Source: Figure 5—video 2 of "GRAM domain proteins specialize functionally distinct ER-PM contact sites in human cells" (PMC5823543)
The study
The authors examine where the ER-anchored human proteins GRAMD1a and GRAMD2a sit in cultured mammalian cells and what they do, including any link to store-operated calcium entry. STIM1 is an ER membrane protein that senses calcium inside the ER.

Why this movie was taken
It is a live time-lapse of COS7 cells expressing GRAMD2a-eGFP (green) and mCherry-STIM1 (red), the second of two example cells; overlap appears yellow. Single merged panel, spinning-disc confocal, focused on the cell cortex as far as the text indicates. ER stores were preloaded in 2 mM calcium, then cells were put in calcium-free Ringer's. Thapsigargin (1 µM), which blocks the ER calcium pump and empties the ER store, was added 30 s after imaging began; methods say 2 mM calcium was returned 100 s later. The methods give the interval as both 5 s and 10 s, so it is uncertain. No clock or scale bar is visible; many file frames are repeats.

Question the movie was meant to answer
How are GRAMD2a and STIM1 distributed, separately and relative to each other, before and after thapsigargin, and does this change over time?

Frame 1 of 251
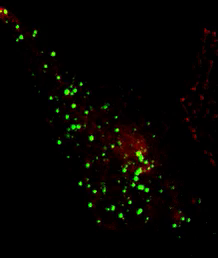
The main cell, a COS7 cell in calcium-free Ringer's, holds two ER membrane proteins that can meet the plasma membrane, and at rest they are arranged very differently. GRAMD2a is anchored in the ER, and its GRAM domain probably reaches across the narrow gap to plasma-membrane lipids. It is already gathered into discrete patches scattered over the cell cortex, as expected of standing ER–plasma membrane contacts. STIM1 senses calcium inside the ER. In other work, a full store keeps it inactive and mobile through the ER; when calcium falls, it oligomerizes, is trapped where ER meets plasma membrane, and opens Orai channels to refill the store.

Here STIM1 is mostly faint and diffuse, densest in a central region that is probably thicker ER, which fits a largely filled store. A few GRAMD2a patches, mainly near that region, also contain STIM1, but this may be bulk ER overlap rather than recruitment. The neighbouring cell shows patchy STIM1 without detectable GRAMD2a, so STIM1 can look clumped without visible GRAMD2a-eGFP; whether those clumps are contacts is unclear.

Thapsigargin will block the SERCA pump, letting ER calcium leak away. The test is whether activated STIM1 enters the existing GRAMD2a patches or builds separate ones, and whether GRAMD2a itself moves.

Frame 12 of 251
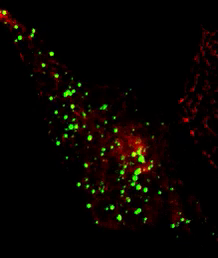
The GRAMD2a contacts hold their positions while more STIM1 signal becomes visible throughout the ER near the cortex. Most large GRAMD2a patches can be matched one to one, so GRAMD2a is probably held at lasting ER–plasma membrane contacts. The exceptions are local: patches beside the STIM1-rich central ER rearrange, and one cluster toward the cell's narrow extension draws closer together.

STIM1 strengthens in the extension and central ER as diffuse or short, strand-like signal rather than new discrete puncta. The gain is shared: STIM1 signal nearly doubles in both cells, and GRAMD2a brightens by about a quarter. Such a joint rise is better explained by a small focus change bringing more cortical ER into the optical section than by STIM1 leaving the bulk ER. This is only the third distinct image, 10 or 20 s into the recording at either stated interval, so thapsigargin, added at 30 s, has probably not arrived. STIM1 is still in its resting, unclustered state.

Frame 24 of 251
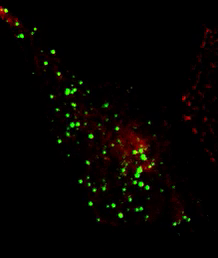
STIM1 still shows no sign of the store-depleted state. Its ER signal remains a diffuse central mass with weak strands, and no new cortical puncta form. The STIM1 gain in the previous note has reversed: signal fades in the cell body, in many GRAMD2a patches and in the neighbouring cell, back to about its starting level, and GRAMD2a dims with it. STIM1 trapped by store loss should persist or grow, and bleaching would not first raise the signal, so a brief focus change is the best explanation.

The GRAMD2a contacts persist without needing visible STIM1 enrichment. Most large patches keep their relative spacing while the whole field shifts slightly, so this is not migration of contacts. Small local remodelling does occur: an elongated patch near the cell's lower margin now resolves into two adjoining spots, and two large patches below the central ER sit closer together. This probably reflects ER or membrane rearrangement at the contacts, although a focus change could contribute.

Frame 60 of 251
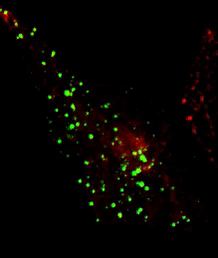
STIM1 remains in its resting arrangement: the central ER signal is still diffuse, and no new cortical puncta form across the cell body. A few GRAMD2a patches, including one near the lower margin, look slightly richer in STIM1, but the change is too small and scattered to call recruitment. Either the store is not yet depleted enough for STIM1 to oligomerize, or thapsigargin has not yet acted. STIM1 becomes somewhat more compact in the narrow extension and in the neighbour's clumps, which could be local ER movement, a focus change or the earliest clustering.

The GRAMD2a contacts keep their overall layout but remodel locally. The two adjoining spots near the lower margin close into one, so their earlier separation was temporary. One patch on the left side of the cell loosens into faint fragments, while large patches below the central ER shift against each other. GRAMD2a is thus probably held at long-lived contacts whose ER attachments can still slide, join or disperse, without visible STIM1 clustering.

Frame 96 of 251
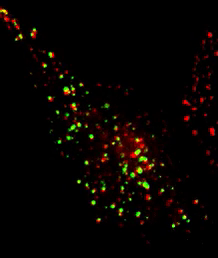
STIM1 has now switched to its store-depleted state. The neighbouring cell leads: its STIM1 strands and clumps gather into rounder, brighter puncta while the main cell has barely changed. In the main cell small foci then appear around frame 84, and one image later puncta are spread across the cell and the diffuse central ER signal begins to break into spots. This fits thapsigargin emptying the store: STIM1 loses luminal calcium, oligomerizes and is trapped where ER meets plasma membrane. Focus change would not convert diffuse signal to puncta or act on one cell first.

GRAMD2a largely keeps its layout, and STIM1 comes preferentially to it. The first rise lies largely over the GRAMD2a patches, about four times the gain at sites displaced from them. STIM1 then extends off one side: about four in five patches still had their strongest local STIM1 on top at frame 80, but fewer than half do now. Other puncta arise with no GRAMD2a, notably along the upper margin and in the lower-right part of the cell. STIM1 thus probably enters pre-existing contacts and grows into an adjoining domain, while also using separate sites. The offsets point in different directions, which argues against channel misalignment.

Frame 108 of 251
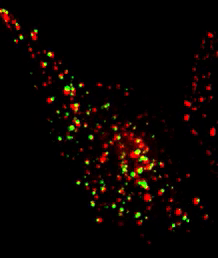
STIM1 is still being moved from the bulk ER into contacts, so the store remains depleted. Existing puncta enlarge and brighten in successive steps and faint ones become distinct across the main cell, while the diffuse central signal breaks up into separate spots. This fits growing STIM1 oligomers being trapped at the cortex. The neighbour's puncta change little, which argues against a field-wide focus or brightness shift and suggests its response, which began earlier, is nearer a plateau.

Most growth is beside GRAMD2a rather than throughout its patches: STIM1 expands at their edges, while several patches, notably on the left side of the cell, stay largely STIM1-free. Puncta that arose away from large GRAMD2a patches also enlarge. The one below the central ER has a small GRAMD2a spot at its edge, and the one in the lower-right part of the cell grows toward a pair of GRAMD2a patches that were there before it. GRAMD2a keeps its overall layout, though a few patches shrink or reshape next to growing STIM1. That could mean the two proteins sort into adjoining domains of one contact, but bleaching or slight defocus could also reduce GRAMD2a signal.

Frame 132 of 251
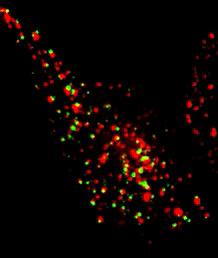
STIM1 keeps consolidating at the cortex, so the store is probably still depleted. Its puncta broaden and neighbouring ones merge or crowd together around the central ER, but their number hardly changes. Growth is slower than the initial burst and mostly enlarges existing sites, as expected once most mobile STIM1 has been trapped. Both proteins dim briefly midway and then recover, probably through focus, but the STIM1 enlargement outlasts this. The neighbour's puncta do not grow and some weaken, consistent with a plateau there.

The two proteins separate further. The brightest nearby STIM1 lay over about two in five GRAMD2a patches at the start of this interval but over only about one in five now; the rest are bordered by larger STIM1 domains. Crowding of STIM1 contributes, but sorting within shared contacts is also likely. Several GRAMD2a patches shrink or fade, including some on the left side that have little STIM1 beside them, so bleaching or focus may explain this better than displacement by STIM1. The small GRAMD2a spot at the edge of the large STIM1 punctum below the central ER persists. The large lower-right punctum still stops just short of its neighbouring GRAMD2a patches.

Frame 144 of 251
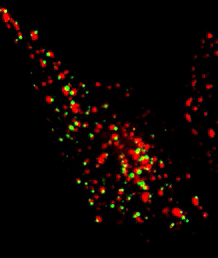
STIM1 has largely reached a plateau. Its puncta persist at nearly the same sizes and spacing in both cells, with only faint diffuse signal left centrally, so most visible STIM1 is clustered and the store probably remains depleted. Even if calcium has been returned by now, thapsigargin's block of SERCA should prevent refilling and so keep STIM1 clustered.

The movement is now mainly within contacts. GRAMD2a patches change shape and shift around the edges of STIM1 domains: one near the extension moves from the top of its STIM1 punctum to the side, and a broad patch in the central cluster breaks into smaller pieces bordering STIM1. The elongated patch below it separates into two spots, then partly closes again. These differing shifts argue against simple channel misalignment and fit flexible, adjoining domains, although small focus changes could contribute. The large lower-right STIM1 punctum has spread a little and now touches a GRAMD2a patch that had lain just beyond its edge, while a second, small GRAMD2a spot becomes distinct on its side.

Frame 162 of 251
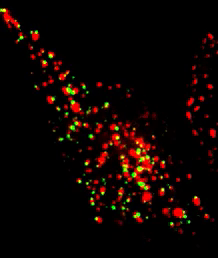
STIM1 stays clustered at the cortex, so the store probably remains depleted, while most of the visible change is GRAMD2a rearranging around STIM1. In both cells the main STIM1 puncta keep their positions. Both proteins dim and then brighten together in both cells, so much of the apparent growth of STIM1, including the rounder punctum below the central ER and weak spots near the lower-right margin, probably comes from focus. The main cell gains slightly more than the neighbour, so slow accumulation may continue there.

Two GRAMD2a patches in the upper cell body join into a bridge between adjacent STIM1 puncta. A patch nearer the extension shifts from the side of its punctum to below it, and the broad central patch now resolves into separate spots. Such differing moves support a flexible boundary within, or between, neighbouring contacts: GRAMD2a probably slides or exchanges along the edges while the STIM1 core stays anchored. The small GRAMD2a spot beside the punctum below the central ER fades, so that association was temporary; those beside the large lower-right punctum persist.

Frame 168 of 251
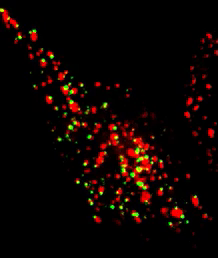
STIM1 remains locked in its clustered state, so the store is probably still depleted. Its puncta keep their sizes and spacing in both cells, apart from a slight shift shared by the whole field.

GRAMD2a keeps rearranging around these stable STIM1 cores. The bridge it formed between STIM1 puncta in the upper cell body separates again into two patches, one beside each punctum, so that joining was short-lived. Near the lower margin, clustered GRAMD2a spots draw into one elongated patch lying across the top of its STIM1 punctum. GRAMD2a also appears on the upper side of the large lower-right punctum, while the spot at its lower edge persists.

A small GRAMD2a spot is again visible at the lower edge of the punctum below the central ER, so its earlier fading was not a lasting loss. GRAMD2a probably exchanges or slides around STIM1-rich domains without mixing into them, although slight focus changes could make the faintest spots come and go.

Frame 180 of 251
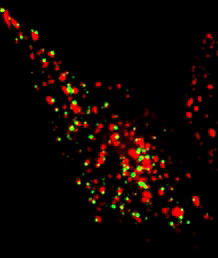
STIM1 remains clustered, so the store probably stays depleted, and GRAMD2a continues to remodel around it. The main STIM1 puncta keep their relative positions. The one below the central ER narrows into two lobes, and some small puncta in the neighbour weaken, but slight defocus or bleaching could explain this as easily as early disassembly.

GRAMD2a in the upper cell body again joins into one patch between two STIM1 puncta, so this bridge forms and breaks repeatedly. A nearby patch on the left side of the cell moves from the top of its punctum to its side. Near the lower margin, the elongated patch separates into two spots, while two patches below the central ER merge into one. These opposite changes are hard to explain by a shift between channels. GRAMD2a probably slides or exchanges as small, mobile ER–plasma membrane domains, while STIM1, perhaps held by lipid and Orai binding, stays more fixed. Neither protein spreads through the other's domain.

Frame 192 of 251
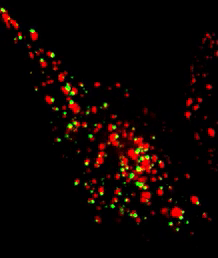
STIM1 stays clustered, so the store probably remains depleted, and the contacts are still remodelling mainly through GRAMD2a. STIM1 puncta keep their spacing in both cells. The one below the central ER regains a broader, more compact shape, so its earlier two-lobed narrowing was not the start of disassembly.

GRAMD2a reverses several of its recent joinings. Its bridge in the upper cell body separates into two patches, and the merged patch below the central ER splits into a large and a small one. Beside the central ER, a string of GRAMD2a spots first draws into an elongated patch, then breaks up again, all along the edge of STIM1 that hardly moves. On a punctum near the lower-right end, GRAMD2a signal passes from the upper left edge to the lower right.

GRAMD2a domains therefore probably exchange or slide as the contact's ER and lipids reorganize, without mixing into STIM1. One GRAMD2a patch near the lower margin loosens and fades, which could be dispersal or slight defocus.

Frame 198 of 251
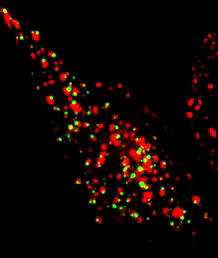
STIM1 stays clustered, so the store is probably still depleted, while GRAMD2a keeps redistributing along the edges of the STIM1 domains. STIM1 puncta hold their sizes and spacing in both cells, apart from a small drift shared by the whole field.

On the left side of the cell, GRAMD2a returns from the side of its STIM1 punctum to the top, reversing the earlier move. Near the extension, a single patch becomes two spots along the upper edge of its punctum, and the elongated patch below the central ER draws into a rounder one. The loosened patch near the lower margin is compact again, so its fading was not lasting dispersal. One spot below the large lower-right punctum fades, through dispersal or slight defocus.

These reversals suggest that GRAMD2a samples several positions around a fairly fixed STIM1 core, probably as the local ER or plasma-membrane lipids shift, rather than being progressively expelled. The adjoining arrangement therefore persists although individual GRAMD2a positions do not.

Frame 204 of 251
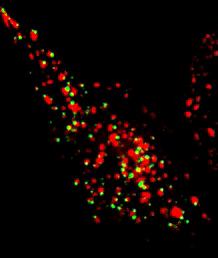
STIM1 stays clustered in both cells, so the store is probably still depleted, and the adjoining GRAMD2a domains take another step of rearrangement. STIM1 puncta keep their relative positions apart from a small drift of the whole field. The one below the central ER becomes slightly more irregular, as it has before, so this is not evidence of disassembly.

Near the extension, the two GRAMD2a spots on top of one punctum largely rejoin into a single patch, and two spots near the lower margin also draw together. Nearby, another patch divides into two stacked spots, and one beside the central ER splits along the STIM1 edge. On a punctum near the lower-right end, GRAMD2a slides a short way along the lower edge, from the lower left toward the bottom, and overlaps STIM1 less.

Joining and splitting in the same step argue against a uniform channel shift. They fit contacts in which GRAMD2a domains, probably following local ER or lipid rearrangement, remain more mobile than STIM1.

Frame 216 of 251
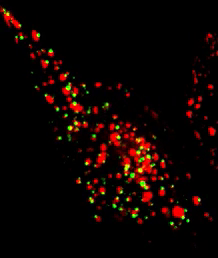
STIM1 stays clustered in both cells, so the store is probably still depleted, and GRAMD2a continues to change position around STIM1 domains that barely move. Apart from a small drift of the whole field, STIM1 puncta keep their spacing. The one below the central ER becomes compact again, so its recent irregularity was reversible.

Near the extension, GRAMD2a on one punctum passes from the top to the right side, while on the next it goes from the right side to the top. On the punctum near the lower-right end it moves from the lower edge to the right. Such opposing shifts again fit local sliding or exchange, probably following ER or lipid rearrangement, better than channel misalignment.

Beside the central ER, stacked GRAMD2a spots draw into one compact patch that overlaps STIM1 more. Separation there is therefore incomplete, or the two domains lie too close to resolve. Elsewhere GRAMD2a still borders STIM1, including the spots around the large lower-right punctum.

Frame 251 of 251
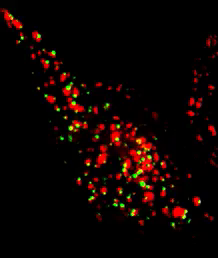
STIM1 stays clustered to the end of the movie in both cells, so nothing shows the store refilling; with SERCA blocked, any calcium returned outside probably could not reverse the clustering. One small punctum at the lower-left margin dims together with its GRAMD2a, which fits that site leaving focus better than STIM1 release.

GRAMD2a keeps remodelling along the STIM1 edges. Beside the central ER, its compact patch stretches into a string, while two nearby spots gradually approach and join into a short bar. Near the lower margin, two spots draw together and then part again, and an adjacent patch comes to overlap its STIM1 more.

Overall, GRAMD2a marks contacts before depletion. STIM1 first gathered largely over these patches and then grew mainly beside them, as neighbouring, partly overlapping domains that persist while GRAMD2a shifts. About nine in ten GRAMD2a patches now have STIM1 alongside, more than chance predicts even in this crowded cell. Roughly a third of STIM1 puncta lack nearby GRAMD2a-eGFP, but unlabelled endogenous GRAMD2a could be present. The movie cannot show whether GRAMD2a helps recruit STIM1; that would require removing it.

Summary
GRAMD2a and STIM1 are ER proteins that meet the plasma membrane at contact sites. At frame 1, GRAMD2a already occupies discrete cortical patches, while STIM1 is mainly diffuse in the central ER, as expected for a filled store. In the main cell this arrangement lasts until about frame 80; the neighbouring cell begins to cluster STIM1 earlier. From frame 84, STIM1 foci appear largely over GRAMD2a patches, and by frame 96 puncta spread across the cell. This fits thapsigargin-driven loss of ER calcium, STIM1 oligomerization and capture at the cortex. The number of puncta levels off near frame 110; they enlarge quickly to about frame 128, then only slowly.

As STIM1 grows it comes to lie mainly beside GRAMD2a. From then to frame 251, STIM1 cores hardly move, whereas GRAMD2a shifts, joins and splits around them. STIM1 never visibly disperses, consistent with SERCA remaining blocked even if calcium was returned.

The file holds 42 distinct images, each shown for about six frames, so it spans about 205 s at a 5 s interval or 410 s at 10 s. Main-cell clustering then begins about 40 or 110 s after the nominal drug addition. The nominal calcium return falls near frame 157 or just before clustering; neither reading shows a reversal.

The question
Before depletion, GRAMD2a marks discrete patches and STIM1 is mostly diffuse, with only a few patches containing both (frame 1). After depletion the relationship changes with time: STIM1 first rises preferentially over GRAMD2a patches (frames 84–96), then the two separate into adjoining, partly overlapping domains (mostly by about frame 140). The strongest local STIM1 lies over about 80% of patches at frame 80, under half at frame 96 and about 15% late in the movie. The other cell shows the same order. This arrangement persists while GRAMD2a remodels (frames 162, 192 and 251). About nine in ten GRAMD2a patches end with STIM1 beside them, but about a third of STIM1 puncta have no nearby GRAMD2a.

The movie answers the order and general arrangement clearly for this cell. It answers the extent of overlap and the timing only partly: colour bleed, bright merged signals and STIM1 crowding blur boundaries, and the drug's arrival is unmarked. It does not test whether GRAMD2a is needed for STIM1 recruitment.

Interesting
1. GRAMD2a repeatedly changes sides or forms short-lived bridges around stable STIM1 cores. Late in the movie, over five images, more than 40% of tracked GRAMD2a spots move appreciably, against under 20% of STIM1 puncta. GRAMD2a may be less tightly anchored, perhaps following lipids or local ER movement. I am fairly confident of the movement, not its cause. Single-particle tracking and FRAP with a lipid sensor, using simultaneous two-channel TIRF, would test this.

2. The move from overlap to side-by-side domains suggests that STIM1 and GRAMD2a sort within shared contacts. A related case is known: super-resolution imaging in HEK293 cells shows STIM1 puncta rearranging into rings around E-Syt1 when calcium enters (PMC6408583). The largest GRAMD2a patches also become smaller, but the total GRAMD2a area changes little and patches with little STIM1 shrink at least as much, so redistribution fits better than simple bleaching or displacement by STIM1. Confidence is moderate for the separation, low for its cause. Simultaneous super-resolution imaging and a lipid-binding-deficient STIM1 would test it.

3. The largest punctum, in the lower-right part of the cell, grows where hazy STIM1 was already present at frame 1 and spreads until it touches GRAMD2a patches that were there first, whereas a GRAMD2a patch in the upper cell body gains little STIM1. Local ER supply or contact composition may determine capture. Confidence is low to moderate. An ER-lumen marker, contact-site markers and repeated depletion after reversible SERCA block could show whether the same sites recur.

